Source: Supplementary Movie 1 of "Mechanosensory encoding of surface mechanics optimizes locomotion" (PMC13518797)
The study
The authors ask what the gentle-touch receptor neurons of the body wall of Caenorhabditis elegans contribute to crawling. They combine behaviour tracking, calcium imaging, force measurements and modelling, and compare wild-type animals with mutants in touch-receptor genes.

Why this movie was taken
It is part of the basic comparison of spontaneous movement. Groups of hermaphrodites crawl freely on NGM agar plates with bacterial food (OP50), in a chamber shielded from outside light, vibration and changes in temperature and humidity. Three labelled panels: left, N2 (wild type); middle, mec-4(u253); right, mec-2(e75). Both mutants lack normal gentle-touch sensitivity: mec-4 encodes a subunit of the mechanosensitive channel, and mec-2 is needed for its proper function. Transmitted white light, no fluorescent marker; worms appear dark on a pale background. Recordings last 15 min and were sampled at 20 Hz; the movie is a reduced version, with a printed clock running from 0 to 898 s (about 1 s per movie frame, but only about half the frames are distinct). No scale bar is visible; whether the panels share the same magnification is not stated.

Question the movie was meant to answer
How do animals of the three genotypes move on food over about 15 min, and do they differ?

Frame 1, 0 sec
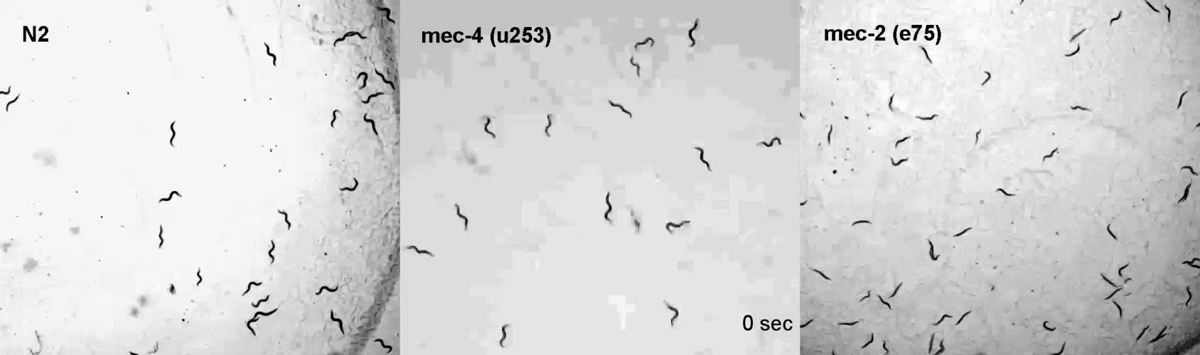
Each animal is a crawling machine lying on its side: motor neurons contract dorsal and ventral body-wall muscle in alternation, and the bends pass along the body and push against the groove it presses into the agar. Six touch receptor neurons run long processes beneath the cuticle. Known work shows that gentle touch opens their MEC-4-containing sodium channels, which need the stomatin-like protein MEC-2, and that the neurons then bias the interneurons driving reversal (anterior touch) or forward acceleration (posterior touch). Crawling itself bends and strains the skin, so these cells might also sense self-motion. Removing the channel, or MEC-2, tests whether that input shapes crawling when nobody touches the worm.

At time zero the motor system is evidently patterning bends in all three genotypes, since most N2 and mec-4 worms hold S-shaped postures with about one to one and a half waves along the body. One N2 animal is folded into a deep hook, perhaps a turn, and several are gathered toward the textured margin, where some touch or overlap. Many mec-2 worms look shorter and straighter, but this could reflect age, magnification or posture, and they are also more crowded. A still frame cannot show speed, direction or reversals.

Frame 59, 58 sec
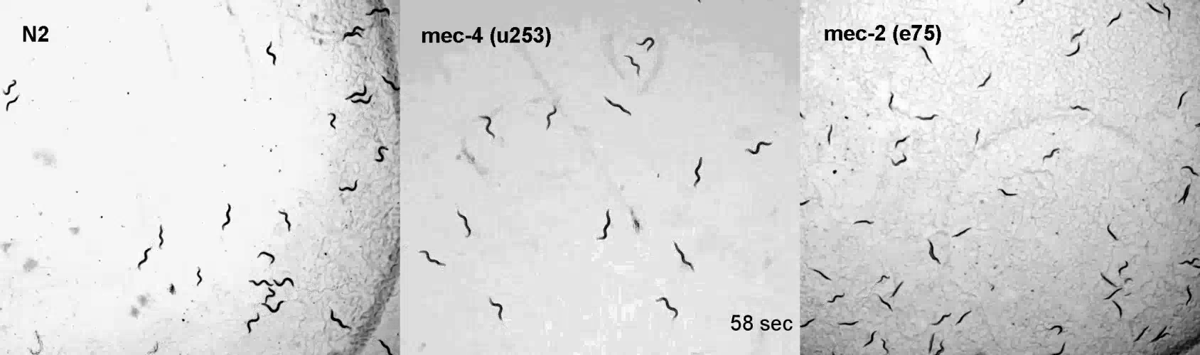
On food, these worms seem to split between travelling and staying put, and the split is clearest in N2. One N2 animal crawls several body lengths toward the food-side cluster, and another glides down the open agar, yet neighbours barely move. Such roaming and dwelling are known states on food, shaped by serotonin and PDF neuropeptides, so a still worm need not be impaired.

The two N2 travellers come close around 10 to 20 s, and the one that had been nearly still then sets off. Touch could have triggered this, but so could spontaneous switching. The other later brushes a dwelling animal, which does not visibly move away.

Several mec-4 worms advance by about a body length or less and one leaves the field, so undulatory propulsion survives without normal MEC-4. Most mec-2 worms hold position and posture, suggesting low locomotor drive here, although crowding, age and food could differ. Two do move: one enters from the field edge by 48 s and crawls about a body length and a half in the next ten seconds, and a smaller one creeps about a body length. Propulsion is therefore available without normal MEC-2. One minute cannot separate genotype from state.

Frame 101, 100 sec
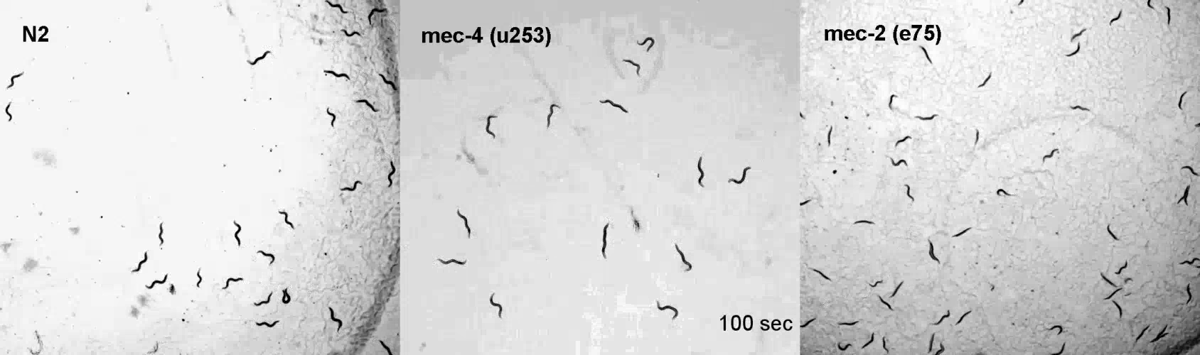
The N2 animals are now reorienting as well as travelling. The contact knot near the food loosens as one worm leaves it, lies against a dwelling neighbour from about 72 to 86 s, then crawls off, while the neighbour barely moves. Again, contact is not enough to rouse a dweller; slow or sustained contact may be a weak stimulus, since touch receptor neurons are known to respond mainly to changes in force.

By 100 s another N2 worm from the knot has curled into a tight loop, probably an omega turn, in which strong one-sided muscle contraction brings the head toward the tail and resets heading. A lone traveller covers about four body lengths.

One mec-4 worm bends sharply and changes course, so turning survives too. The mec-2 traveller reaches a small neighbour by about 70 s, lies against it for a few seconds, then crawls on for nearly five body lengths by 100 s, about three of them within 18 s, while the neighbour and most others stay put. mec-2 worms can thus propel themselves as briskly as the N2 travellers here, so their stillness more likely reflects how often they engage that drive. This departure followed contact, but normal MEC-2 was not needed for it.

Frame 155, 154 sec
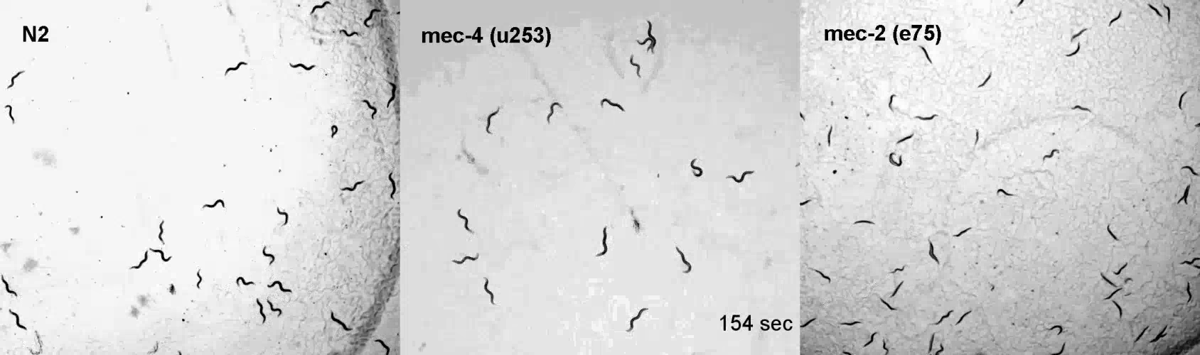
Turning looks like a brief, self-limiting motor programme available in all three genotypes. The looped N2 worm has unfolded by 108 s, as expected for an omega turn, in which extreme one-sided contraction relaxes and undulation resumes. It then mostly lingers, so reorienting need not lead to roaming. A second N2 worm hooks sharply near 128 s, reaches a neighbour's end by about 138 s, slides across it, then shifts back slightly while the neighbour barely moves. Contact may have triggered a short reversal, but spontaneous backing is possible, and nose-touch neurons could contribute. Another N2 dweller starts crawling without visible contact.

One mec-4 worm opens a long-held U-bend and advances about a body length; another curls tightly by 154 s. A third crawls into the field by about 132 s and overlaps a hooked dweller by 144 s; neither withdraws. In mec-2, the traveller reaches a neighbour by about 110 s, the two lie against each other, and a tight double curl forms there by 154 s. Normal MEC-4 and MEC-2 thus seem dispensable for deep bending, although turn frequency may differ. Most mec-2 animals remain still.

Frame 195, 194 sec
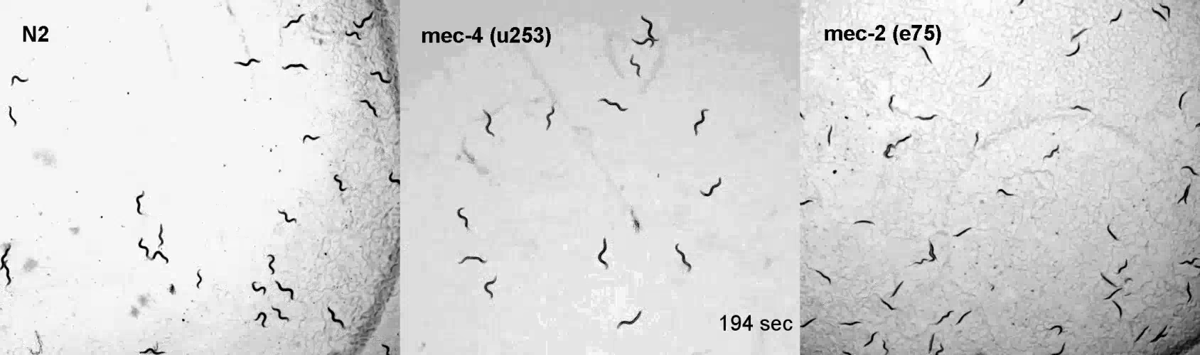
Turning now looks repeatable as well as brief, probably because reversal and turn circuits can fire again before forward crawling settles. The mec-4 worm curled at 154 s uncoils by 160 s, coming almost end to end with a neighbour, curls again by about 166 s, then heads off on a new course; the neighbour shifts about a body length. In mec-2, the two joined worms bend together: they straighten side by side by about 166 s, and one end is tightly curled again by 180 s. Such clinging, coiling contact could be a male searching along a mate, but the plates were meant to hold hermaphrodites and sex cannot be seen here, so this is a guess.

One N2 worm uncoils by 160 s, advances about a body length, then nearly stops. Another crawls roughly three body lengths, passes very close to a dweller, slows, and turns away; the dweller holds its place. Two N2 worms cross and separate by about 174 s, and a pair at the field edge meets, parts and closes up again. Wild-type touch sensing thus does not enforce lasting separation. Most mec-2 worms stay put.

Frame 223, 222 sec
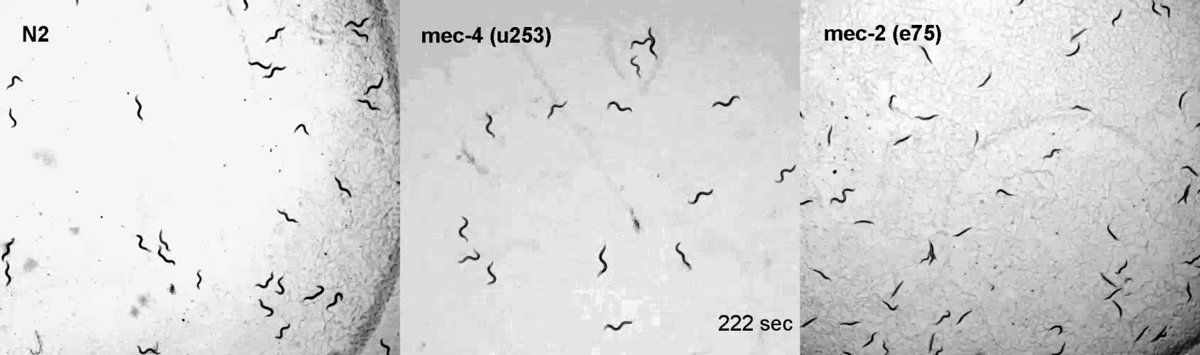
In mec-2, the strongest run of this interval belongs to two worms crawling as one. The joined pair coils tightly against a third worm near 204 s, stretches out by 208 s and crawls away together on regular deep waves for about three body lengths by 222 s; the third worm stays. The moving body is about twice as long as a single mec-2 worm, and the spot where the pair had lain is empty. If one partner were a male, this would fit other work in which hermaphrodites speed up and lead when a male contacts them (PMC12843523), but that remains a guess. Either way, mec-2 worms can propagate bends and run.

In N2, one worm bends sharply and meets another near 204 to 208 s; the contacted worm has moved off by 212 s. Touch-evoked escape fits this timing, but spontaneous crawling remains possible. A nearby worm closes one end into a small loop, loosens, loops again, and opens by 216 s, supporting repeated turning bouts. Another leaves its group almost straight for three to four body lengths.

One mec-4 worm advances about a body length and another enters the field; most others barely shift, so stillness is not unique to mec-2.

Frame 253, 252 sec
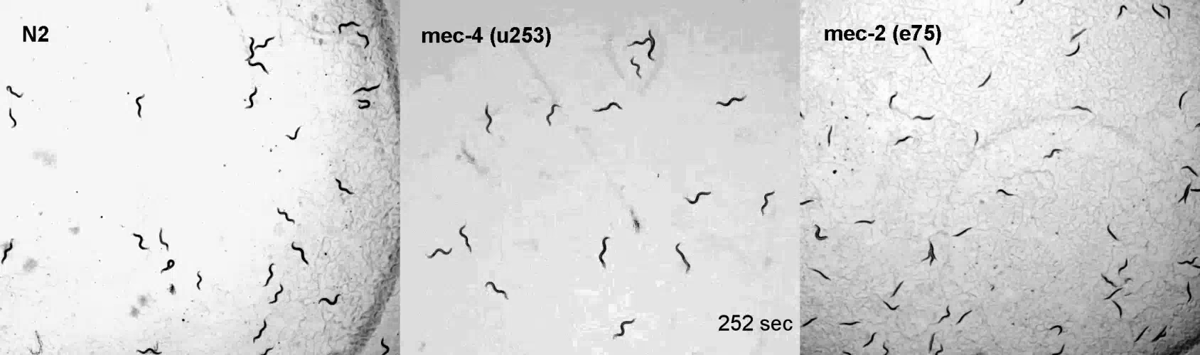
Wild-type worms are showing how weakly contact and departure are coupled. Two N2 animals stay touching for about 25 s until a third crawls down and meets one of them by 248 s. By 252 s it is the other partner, not visibly touched by the newcomer, that has left by about a body length. Movement passed through the middle worm could have stimulated it, but spontaneous state switching fits equally well.

Deep bends also vary in duration. One N2 hook tightens by 232 s and relaxes by 242 s, with little displacement, whereas another worm coils beside its companions and still holds the loop after about 10 s. The turn programme therefore need not end quickly or lead to a run.

One mec-4 worm folds sharply by 242 s, then heads away from its neighbour. The mec-2 pair reaches the field edge by 232 s and, by about 240 s, comes back into view still joined and curled, so its run ended in reorientation without separation. Most mec-2 animals still hold position.

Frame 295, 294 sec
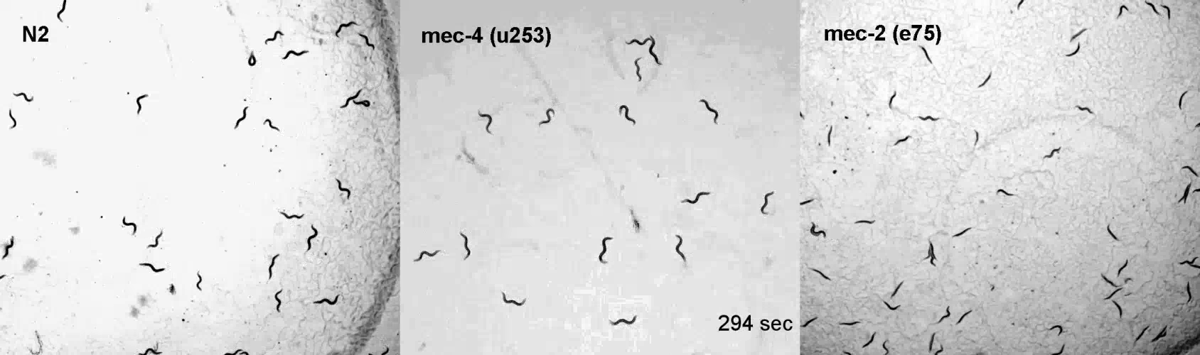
Turning without travel dominates this interval, which suggests that the deep-bend programme can run repeatedly while a worm dwells, giving local search around food rather than a new run. In the upper N2 group, two neighbours draw apart, touch again by about 266 s and bend side by side. By 280 s one has closed into a tight loop while the other is pulling away; the looped worm loosens by 288 s, then closes again. Touch could have prompted the parting, but so could spontaneous turning.

At the food edge, another N2 worm goes from a U-bend to a small loop by 272 s and holds it for about 20 s against its companion. The N2 loop still held at 252 s has opened by 266 s, with little travel afterwards.

One mec-4 worm curls, opens and curls again almost on the spot; another advances about a body length, then shifts partly back, perhaps by a reversal or turn. Such on-the-spot rebending therefore does not need normal MEC-4. The joined mec-2 worms tighten into a double coil by 280 s and unfold by 288 s, still together, so their bending cannot be credited to one animal turning alone. Most other mec-2 worms stay put.

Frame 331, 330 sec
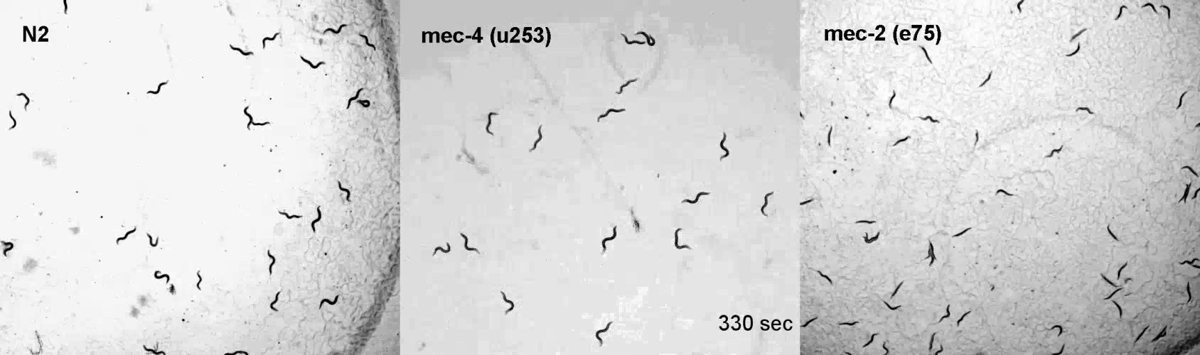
A turn can end in a run or in nothing, probably because deep bending and sustained forward drive are separately gated. In mec-2, the joined pair rebends on the spot until about 310 s, when two outlines show side by side. It then stretches into one chain of regular deep waves, crawls about two body lengths by 324 s, and folds beside a still worm. Bend propagation thus survives without normal MEC-2, even with a partner attached. In other work, stretch feedback within the motor neurons coordinates bends along the body, and that may suffice here. Most other mec-2 worms keep their places.

One mec-4 worm loops near 318 s, opens by 324 s and leaves on a new heading, while a neighbour holds its loop against a companion to 330 s. Several others creep about a body length.

The upper N2 loop opens by 298 s, closes again by 314 s and opens for good by 318 s, when its owner moves on slowly; one turn bout can thus contain a second loop. The food-edge loop persists throughout. Two N2 neighbours rebend and come into contact by about 326 s.

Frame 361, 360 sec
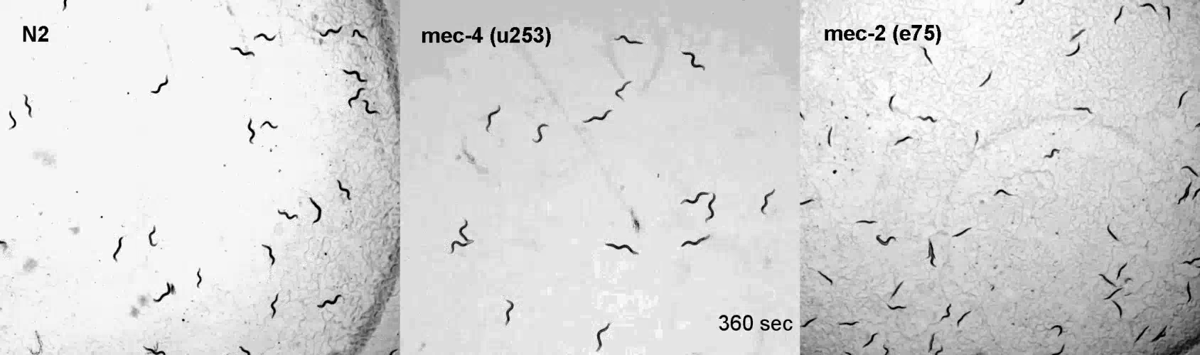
Release from a long-held bend now occurs in both N2 and mec-4, supporting the idea that holding a bend and driving a run are separately controlled. The N2 food-edge loop has opened by about 340 s, before a worm crawling in from the upper group draws alongside, so the newcomer did not trigger the release. Its owner then stays close by. The mec-4 worm looped against its companion opens by 336 s and crawls away about a body length and a half, while the companion stays put. Another mec-4 worm folds near 346 s and is extended by 356 s with little travel.

Meeting a neighbour again has no fixed outcome. One mec-4 worm crawls about two body lengths with regular waves, then slows beside a dweller, which holds its place; a mec-4 pair closes into contact by 344 s and stays together. In N2, a touching pair parts by about 340 s.

The joined mec-2 worms rebend beside a still worm and barely advance. Almost all other mec-2 worms remain still.

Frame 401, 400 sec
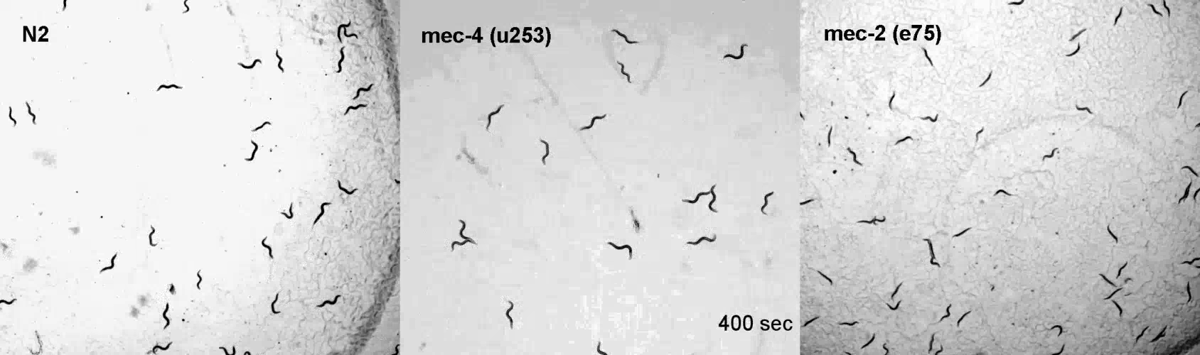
Withdrawal followed by a deep turn is the sequence this interval best displays in N2. Three worms near the food edge bunch together by 368 s; one loops and reopens without leaving, while another draws away by 380 s, coils by about 390 s and is extended by 400 s. In other work, anterior touch drives a reversal that often ends in an omega turn, the whole escape taking about 10 s (PMC3614513). This sequence takes about 30 s and I cannot tell head from tail, so touch-evoked escape is possible but not the clear favourite. A neighbouring N2 worm coils and opens by about 392 s without visible contact, so spontaneous turning explains that one better. Two other N2 worms meet end to end and stay close for about 25 s.

One mec-4 worm bends tightly, then extends toward a neighbour; another runs about a body length and a half. In mec-2, the joined pair meets a still worm by 366 s and three bodies tangle at 372 s. By 376 s the broader partner leaves and crawls about three body lengths before slowing, while the slimmer one stays coiled against the still worm. Parting without normal MEC-2 therefore occurs, after more than four minutes of contact. Most other mec-2 worms stay put.

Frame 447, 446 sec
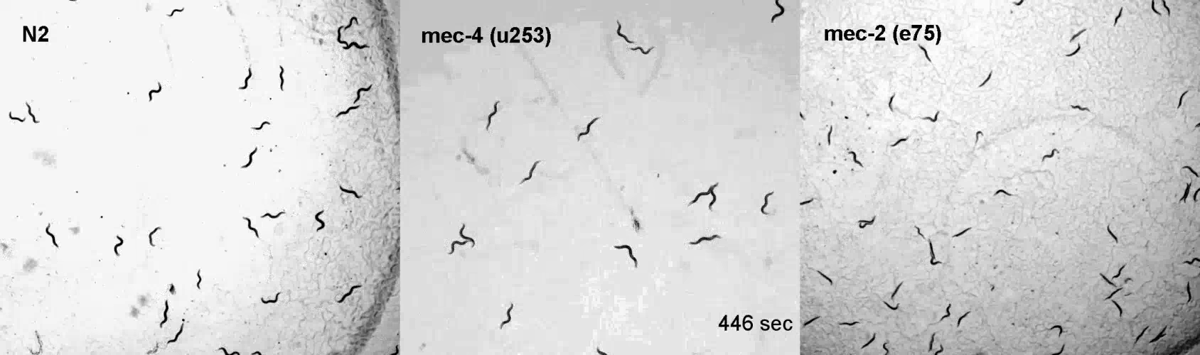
Turn release and run initiation again come apart. The N2 worm hooked near the food edge at 400 s tightens until 416 s, opens by 424 s, then barely travels. A second, lower down, loops from about 416 to 424 s and opens by 432 s, with only modest displacement. Neither visibly touches a neighbour, so internal switching is the simpler explanation. One N2 worm sustains a run from the field edge, about three body lengths. Two others come into contact by about 416 s and then stay close, so contact again does not provoke withdrawal.

In mec-4, one worm crawls about two body lengths to the field edge, while another folds beside its neighbour and extends alongside it by 446 s.

In mec-2, the worm that ran off at 376 s stays where it slowed and makes only small bends: its run ended in dwelling. The worm left behind slips free of the still worm at about 416 to 424 s, hooks beside it, and is looped over it again by 438 s, so it returns to contact rather than leaving. Almost all other mec-2 worms hold position, which keeps low run initiation the likeliest reading, though food and crowding remain possible causes.

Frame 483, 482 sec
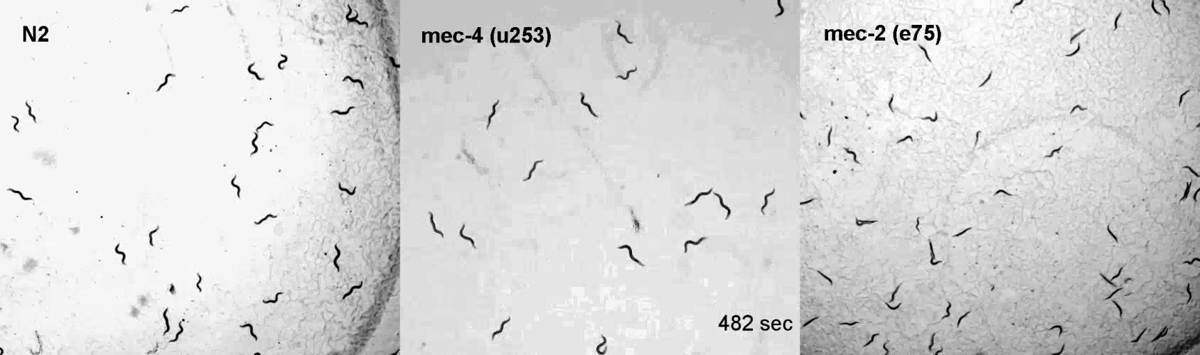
Fast and slow versions of the deep-bend programme now sit side by side, and only some lead to travel. In N2, the worm near the food edge closes into a tight loop by about 452 s, opens by 458 s and crawls on more than a body length with regular bends. It touches no visible neighbour, so a spontaneous omega turn fits best. Another leaves the upper group and reaches the field edge, about two body lengths away, while a worm in the open agar hooks by 476 s and stays put.

In mec-4, one partner of the lower pair curls by 458 s, straightens by 464 s and draws away about a body length, its companion staying behind. A second arches by 458 s and reopens on a different axis. Reorienting and parting thus again occur without normal MEC-4.

The mec-2 worm that lies over its companion closes a small ring around the companion's end from about 460 to 466 s, and by 470 s is stretched almost end to end with it, still attached. This is bending tied to a partner, so it says little about a free-running turn circuit. Most other mec-2 worms remain still.

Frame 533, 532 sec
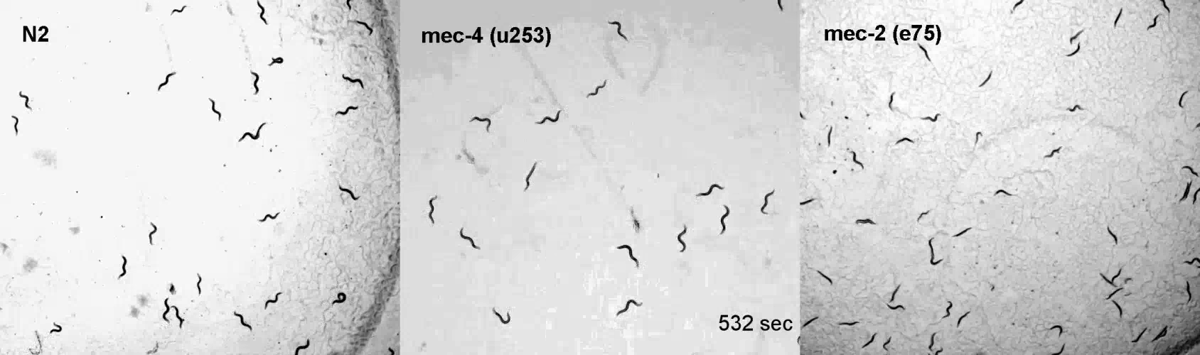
Close passage of a travelling worm does not reliably recruit its neighbours, even in N2, where gentle-touch sensing is normal. One N2 worm crawls along the food margin and is close beside a dweller at 500 s. It continues to the field edge, while the dweller keeps its place and closes into a loop only by 532 s, a delay that favours a spontaneous turn. A second N2 traveller passes a paired group at about 508 s without stopping. The pair then bunches tightly by 516 s, so contact could have contributed, but their mutual movement explains it too. A third worm loops by 532 s with no visible contact.

In mec-4, one worm bends sharply as a neighbour approaches at 508 s, then leaves on a new axis by about a body length; another loops at 516 s, opens by 524 s and advances. Reorientation near a neighbour therefore needs no normal MEC-4, and nose-touch neurons or internal switching could supply it.

Almost all mec-2 worms hold position, and no new run starts.

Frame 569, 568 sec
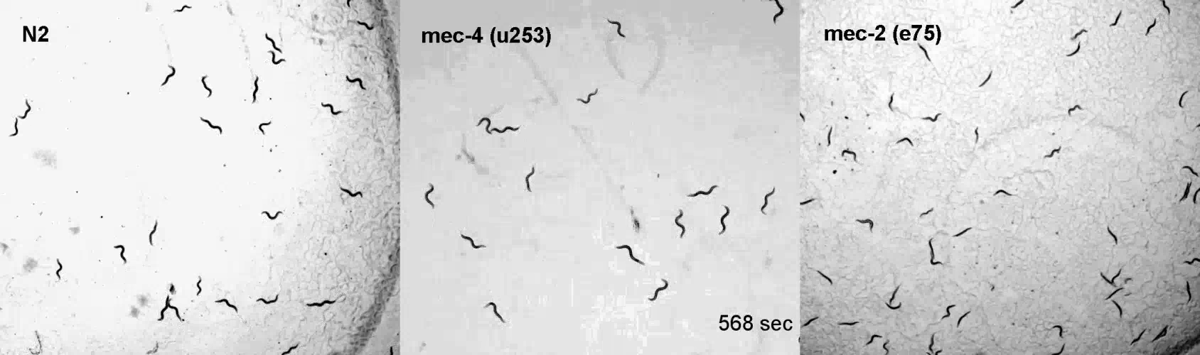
Two N2 worms show opposite outcomes of parting, consistent with each animal gating its own turning and travel. They overlap at 532 s and separate by 544 s; one then bends deeply by 550 s and reopens on a new axis by 556 s, while the other stays and curls gradually. Touch-evoked withdrawal could explain the first, but so could spontaneous turning.

Both N2 loops seen at 532 s open within about 12 s, with little travel afterwards. A newcomer reaches the upper of these worms by 568 s, just as it hooks, so contact may have contributed. Another N2 worm crawls about two body lengths away from the field edge.

One mec-4 worm advances slowly, about a body length and a half, until it meets a neighbour. That neighbour was already bending before contact, which argues against touch as the initial trigger.

In mec-2, what passes for one still worm proves to be two lying in register: their bodies draw apart into parallel curves by 554 to 562 s and merge again by about 566 s. Close contact can thus last for minutes without either leaving. Another worm reorients nearby, but most stay still.

